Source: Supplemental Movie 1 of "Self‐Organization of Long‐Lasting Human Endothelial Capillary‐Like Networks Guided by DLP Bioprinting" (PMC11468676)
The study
The authors mix human endothelial progenitor cells (EPCs) from umbilical cord blood into a light-curable hydrogel, project a UV pattern through a 10x objective to harden it on a glass coverslip, wash away the unhardened gel and cells, and culture the printed structures in EGM-2 medium. They compare gel recipes and printed shapes (lines, branching trees, capillary-bed designs).

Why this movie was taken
To follow the living cells in and around a printed structure during early culture. It is a single-panel greyscale transmitted-light time-lapse with no fluorescent marker, taken with a 10x objective at 37 °C and 5% CO2. The printed clock runs from 0 h to 74 h over 75 frames, about 1 h per frame (the methods give 30 min between images). Whether 0 h is the moment of printing is not stated. There is no scale bar. The caption does not give the gel recipe, the printed pattern or the cell donor.

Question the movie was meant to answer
What do the encapsulated cells and the printed structure do over about three days in culture?

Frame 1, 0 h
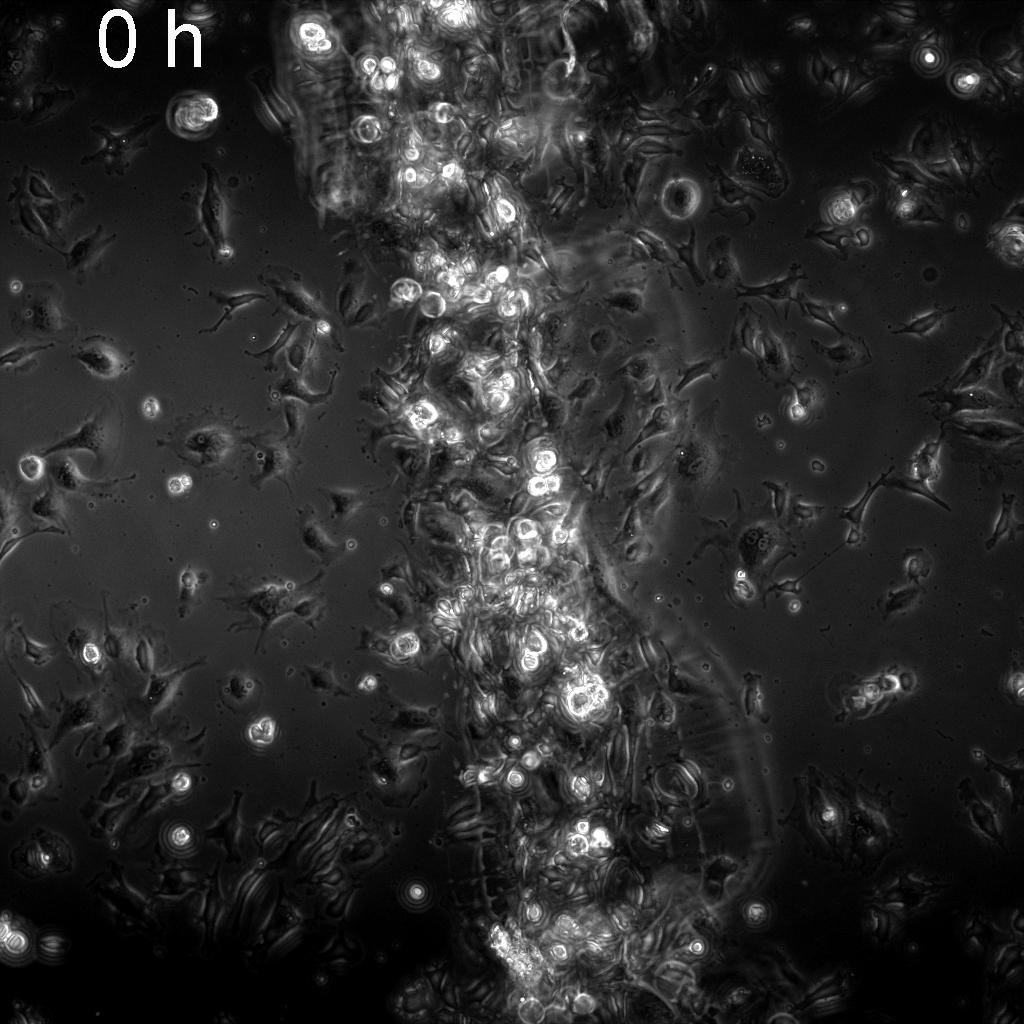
Human endothelial progenitor cells, the lining-forming cells of blood vessels, are being cultured in and around a strip of light-cured hydrogel on glass. Endothelial cells in other cultures grip adhesive matrix through integrins, pull on it with actomyosin, and open paths through it with proteases. Growth factors in EGM-2 drive them to migrate and divide, and cell-cell junctions join them into sheets or cords. The movie asks whether the encapsulated cells survive, spread and connect, and whether the gel keeps its printed shape under their traction and any enzymatic digestion.

The culture is already active. Many cells outside the crowded strip lie flat with tapered processes and ruffled margins, so they have attached and spread; that usually takes hours, so 0 h is probably not the moment of printing. They may be cells that survived the wash or cells that left the gel, and one frame cannot separate these. They touch in small groups but form no continuous monolayer. Within the strip, many cells remain round and refractile, probably still confined by gel, though some could be dividing, dying or loosely attached. Elongated cells crowd among them. A faint curved border bulging from one flank probably marks swollen, partly detached or weakly cured gel.

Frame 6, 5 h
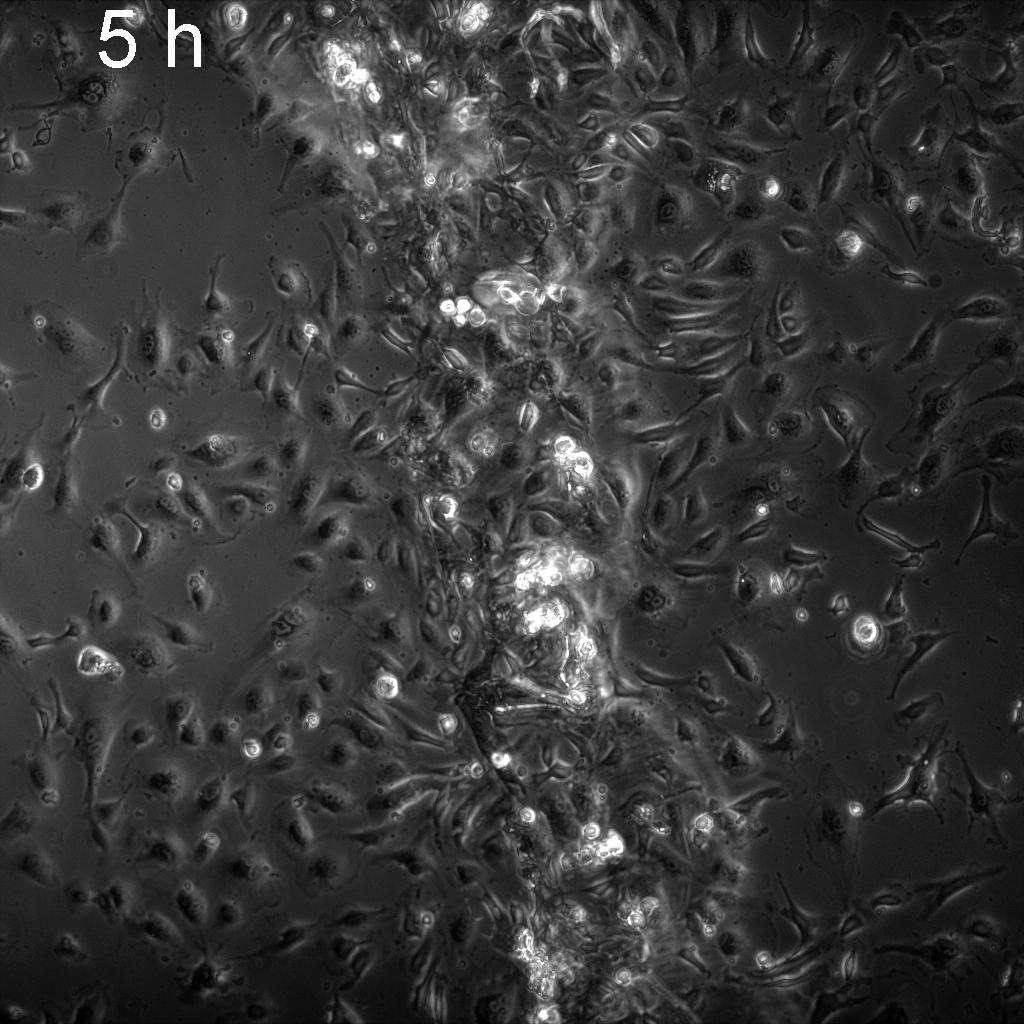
The endothelial cells are leaving the crowded strip and spreading over the glass, while the material they leave behind begins to gather into clumps. Spread cells become denser beside both flanks, many elongated and pointing away from the strip, as its packed, refractile population thins. Five hours is too short for division to explain most of this, so migration probably dominates, driven by actin-based protrusion and integrin grip. More even lighting also reveals some outer cells that were already there. This outflow makes gel-derived cells a likely source of at least some of those already outside at 0 h.

From about 3 h, the remaining bright cells and gel form separate clusters with flatter cells between them. The upper arc of the curved flank border fades into the spreading cells by 3 h, whereas the lower arc blurs but can still be traced at 5 h, when a dark fold and taut strands cross the lower strip. Cell traction is probably gathering and tearing softened gel; proteolysis, swelling or detachment could contribute.

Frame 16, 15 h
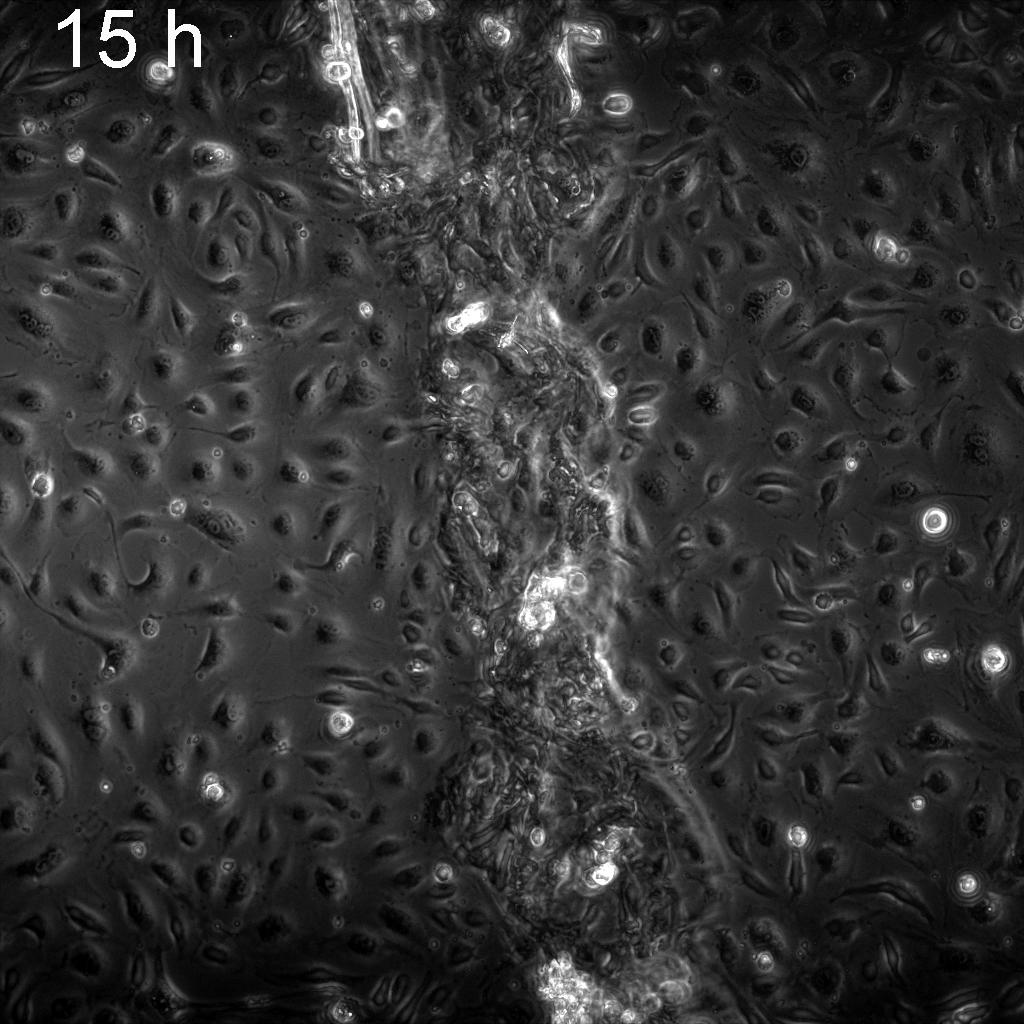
The endothelial cells have nearly covered the glass on both sides, while the strip between them changes from scattered bright clumps into a dense, coarse-textured band without clearly narrowing. The large gap beside the upper strip fills progressively, mostly between 5 and 8 h, and spindle-shaped cells pointing away from the strip give way to broader, more evenly spaced ones, closer to a cobblestone sheet. Crowding and new junctions probably restrain migration, as in other endothelial cultures, though junctions are not visible here. Ten hours allows some division to add to the outflow; a few bright, closely paired cells fit this but do not prove it.

Within the strip, bright clusters shrink and the flatter cells between them merge into crumpled texture by about 10–12 h, which could be tightly packed cells as much as folded gel. Straight strands stand out near its upper end, and one flank sharpens into a bright rim. Actomyosin traction is probably compacting softened gel and drawing cells together, perhaps helped by proteolysis. The lower curved border still holds its place.

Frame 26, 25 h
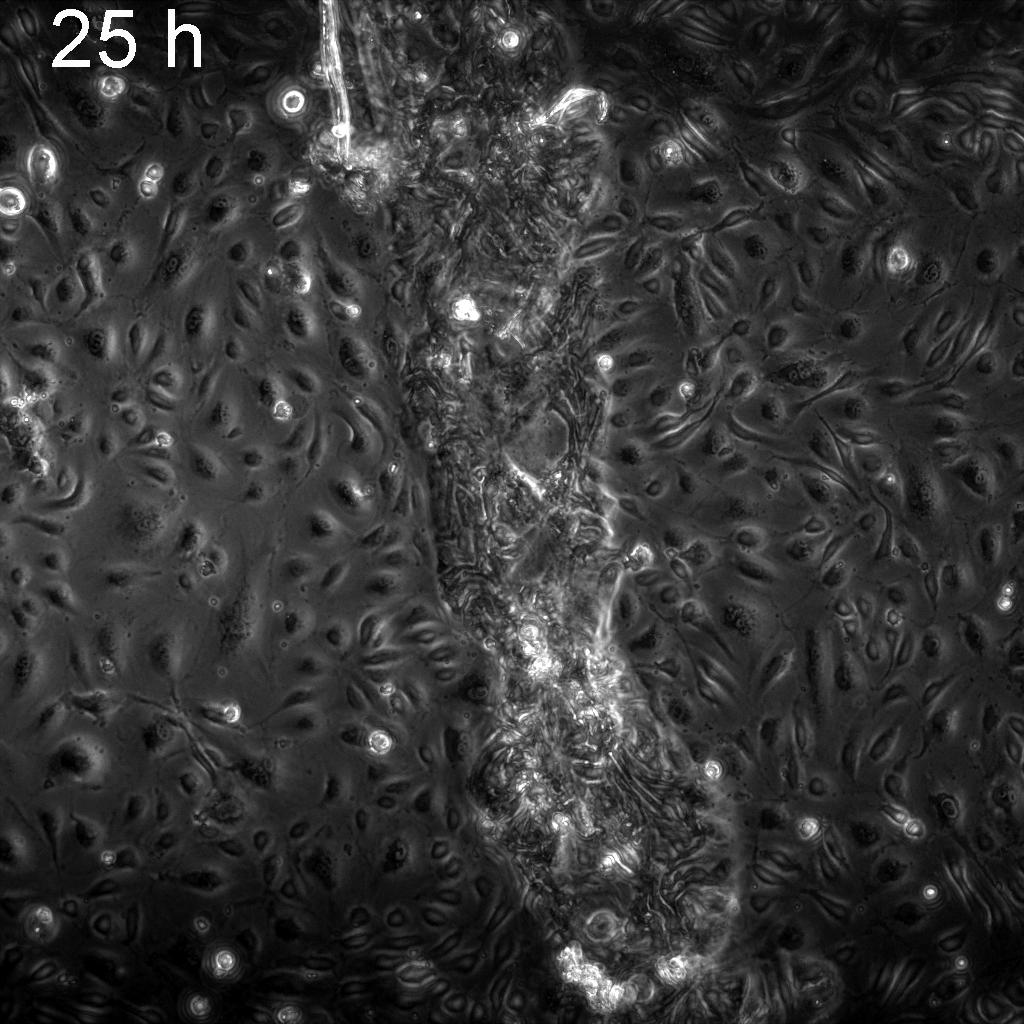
The strip is now being reorganised from within more than it is shrinking: its width changes little, but its cells and gel regroup. Elongated cells line up lengthwise along one mid-strip flank, and others fill the lower lobe toward its curved border. Contact guidance along the edge and tension in the gel probably steer them.

From about 18 h, paler, cell-poor patches open in the mid-strip, bounded by bright ridges. Meanwhile, the central bright clump moves along the strip toward the lower lobe, mostly between 18 and 23 h and by about one or two cell lengths, then breaks into smaller clusters by 25 h. Traction on the softened gel probably drives this, though proteolysis or cells crawling apart could open the same patches.

Outside, the sheet persists and keeps rearranging, with more spindle-shaped, aligned cells beside the upper strip. Rounded pairs suggest continuing division, but gaps remain, so net growth is unproven.

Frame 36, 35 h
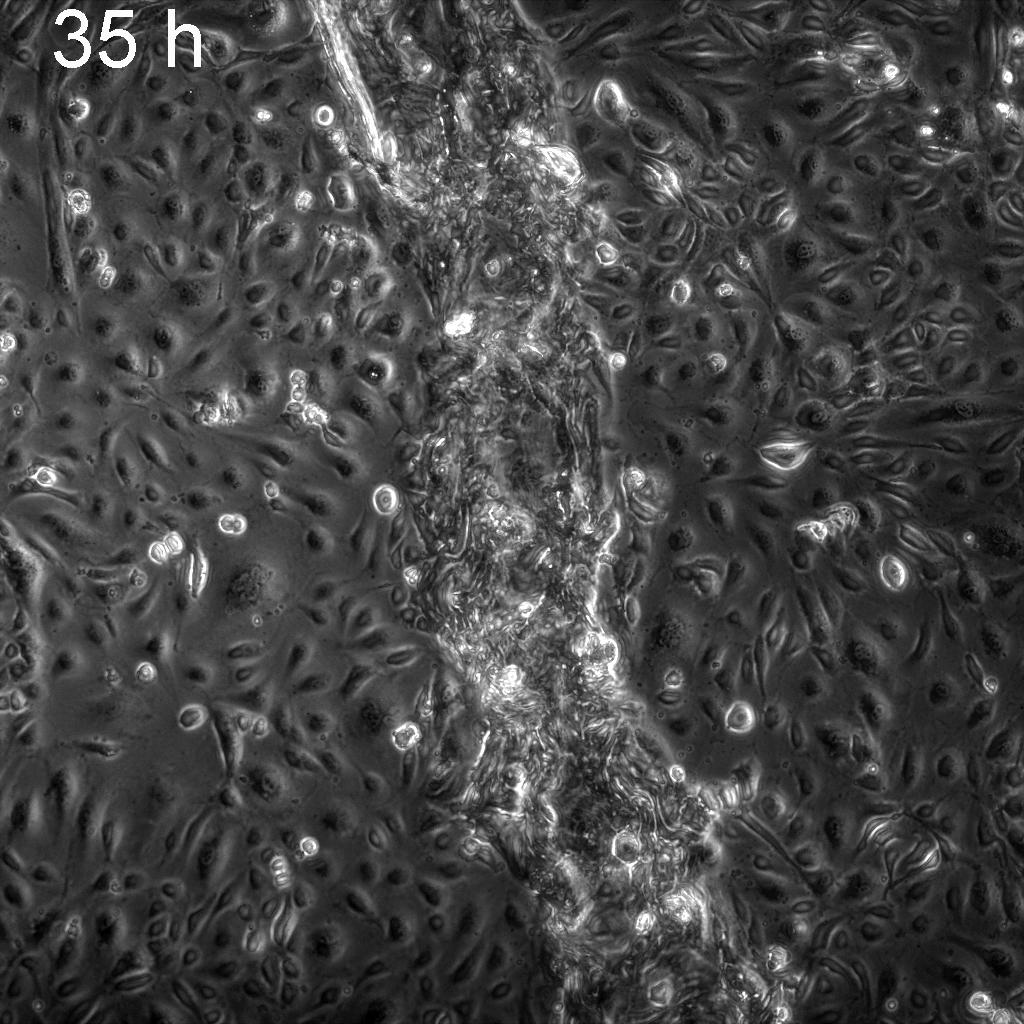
The strip is being rebuilt at both ends as tension shifts its cells and gel. In the lower lobe, the bright clusters that capped its apparently free end are carried toward the mid-strip and the curved flank, mostly between 27 and 31 h and by about one or two cell lengths, then hold still. The curved border breaks into points tied to the sheet, and cell-rich tissue appears beyond the clusters, so by 35 h the rounded lobe has become a ragged cord running out of view. The upper bright clump hardly moves, so this is local rearrangement, not whole-field drift. Actomyosin pull on softened, poorly anchored gel probably hauls the cap back; the tissue beyond it could be strip drawn in from farther along or cells filling the space, and proteolysis or detachment could help. At the other end, the straight strand tilts inward, mostly between 28 and 32 h, as the upper strip narrows by roughly 15%.

In the mid-strip, elongated cells line the flank of the pale patch, and a swirled cluster forms below it by 30 h, then flattens by 35 h. The patch partly refills, so these openings are not lasting lumens.

Outside, the sheet persists with some gaps. More rounded pairs and short chains suggest division, but some could be dying or detaching cells.

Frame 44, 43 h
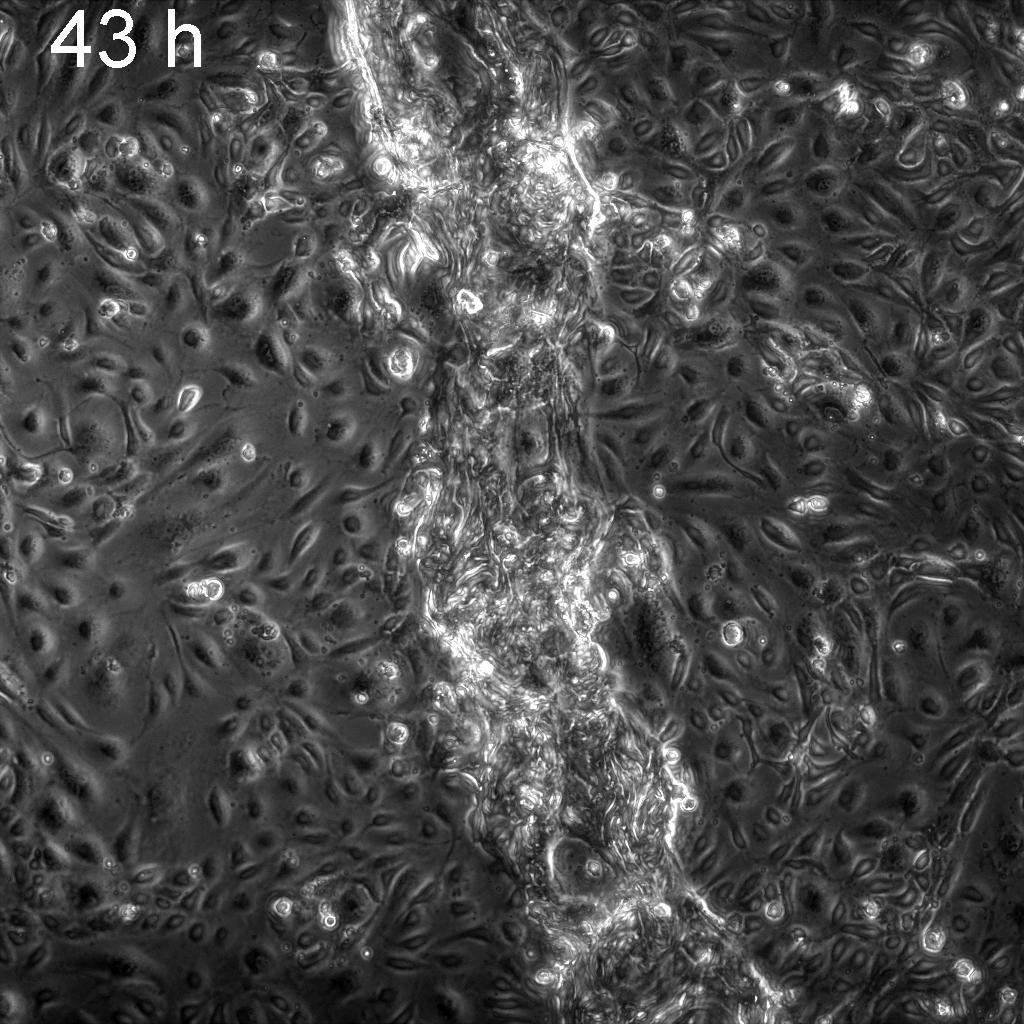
The remaining tissue in the strip is pulling into thicker knots joined by narrower, tauter stretches, while the outer sheet persists around it. Two bright masses build up on opposite flanks of the upper strip from about 36-38 h, one of them swirled, and the segment below them narrows modestly and carries lengthwise cells. Actomyosin tension passed through cell contacts and softened gel could do this, with stronger cohesion or anchorage where the knots form.

The lower cord keeps its course but gains a straight, bright edge from about 38 h, so it now looks stretched between attachments rather than simply ragged. A rounded cell-rich bulge also grows from the mid-strip flank from about 38 h, and swirled cells gather beside the upper strip by 42-43 h. They could be migrating out or being recruited from the sheet.

Outside, gaps persist and small refractile clusters form in places. Division, death and detachment remain hard to separate, so net growth is still unproven.

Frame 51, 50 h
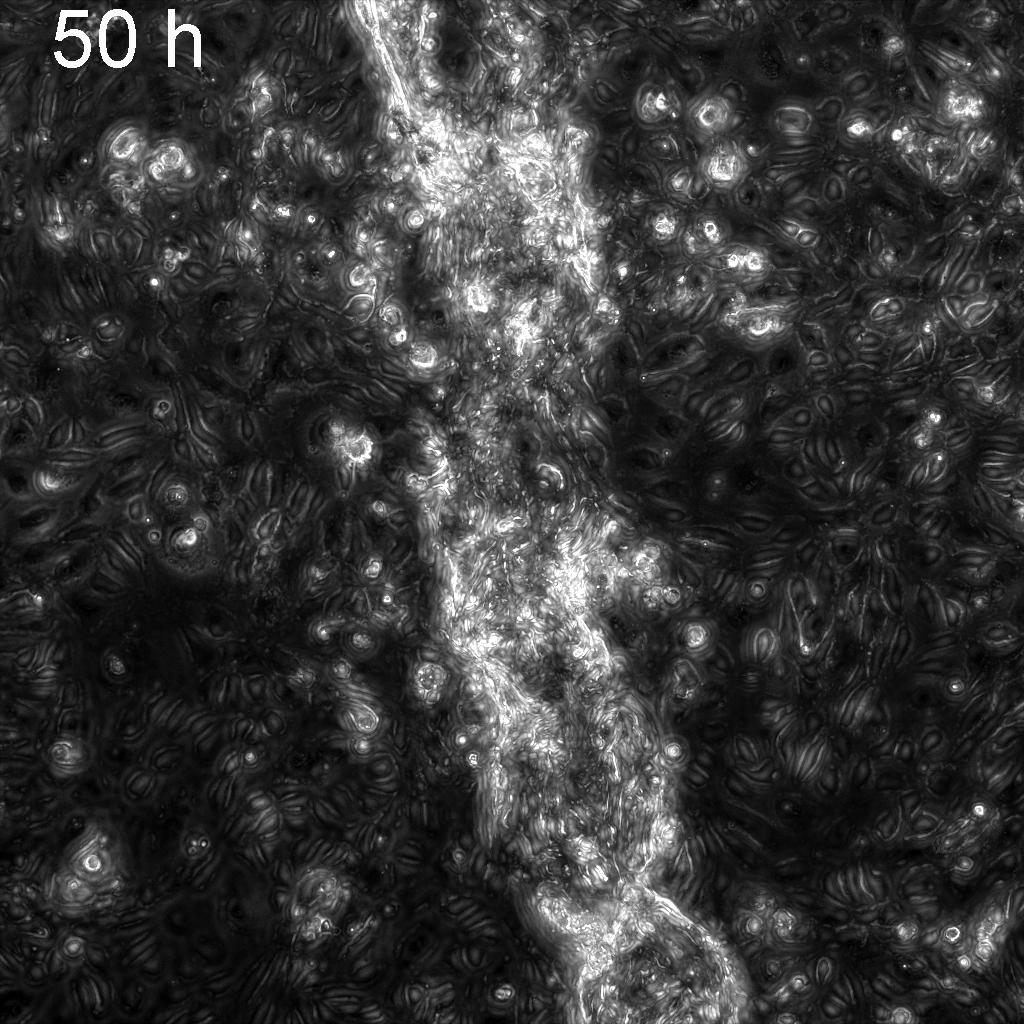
The cells are gathering into compact aggregates both inside the strip and out in the sheet, as tension in the strip is redistributed. In the upper strip the two bright knots draw closer and are bridged by bright tissue. The narrower segment below carries taut, lengthwise cells, and at 47 h an oval opening appears among them; it closes down and fades by 50 h, another opening that does not last. A second opening near the upper end, visible since about 43 h, is still there at 50 h. The straight edge of the lower cord bows outward by 49-50 h, probably because an attachment slipped or cells regrouped. Actomyosin traction on softened gel remains the likeliest driver.

Outside, loose cells beside the upper strip round up into a tight cluster and shift somewhat toward it, while swirled groups also form farther away. Bright rounded cells become more numerous by 47–48 h. Cohesion may be overcoming grip on the glass, although division or death could contribute.

The sudden striped look of the sheet after 48 h is probably a focus change, so its apparent filling-in from then on is not evidence of growth, and rounded cells there could be raised, dividing or dying.

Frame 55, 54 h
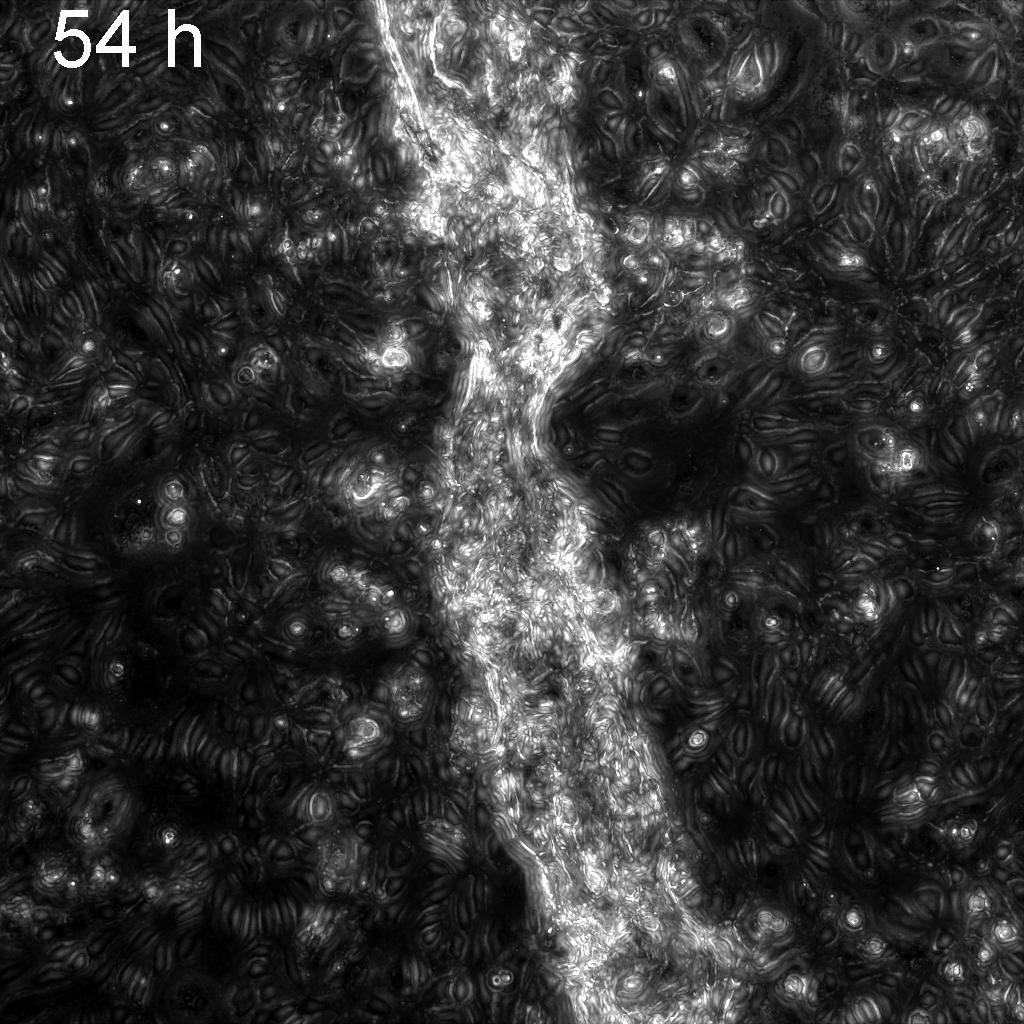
The endothelial tissue is tightening a waist into the mid-strip, the clearest local narrowing so far. The flank below the upper knots firms up at 51 h, turns concave by 53 h and is deeply notched at 54 h. The opposite flank also draws in from about 52 h, but without a notch, leaving the waist about half its 50 h width. Cells line up along the curved edge, as expected if actomyosin tension runs between better-anchored tissue above and below. Softened or digested gel may have let it yield, and edge cells moving into the sheet may have thinned it; a contour alone cannot separate these.

The loop in the lower cord holds cells throughout and loses its distinct rim by 54 h, leaving a darker cell-filled patch, so it looks more like a fold than a lumen. The opening near the upper end, in contrast, is still visible and gains a bright rim. The mid-flank cell cluster now stands apart, probably left behind as the strip edge retracts.

Outside, the sheet persists, with broad, flat cells beside the notch. Several aggregates fade or flatten, so the clustering I stressed at 50 h seems at least partly reversible, though focus contributes.

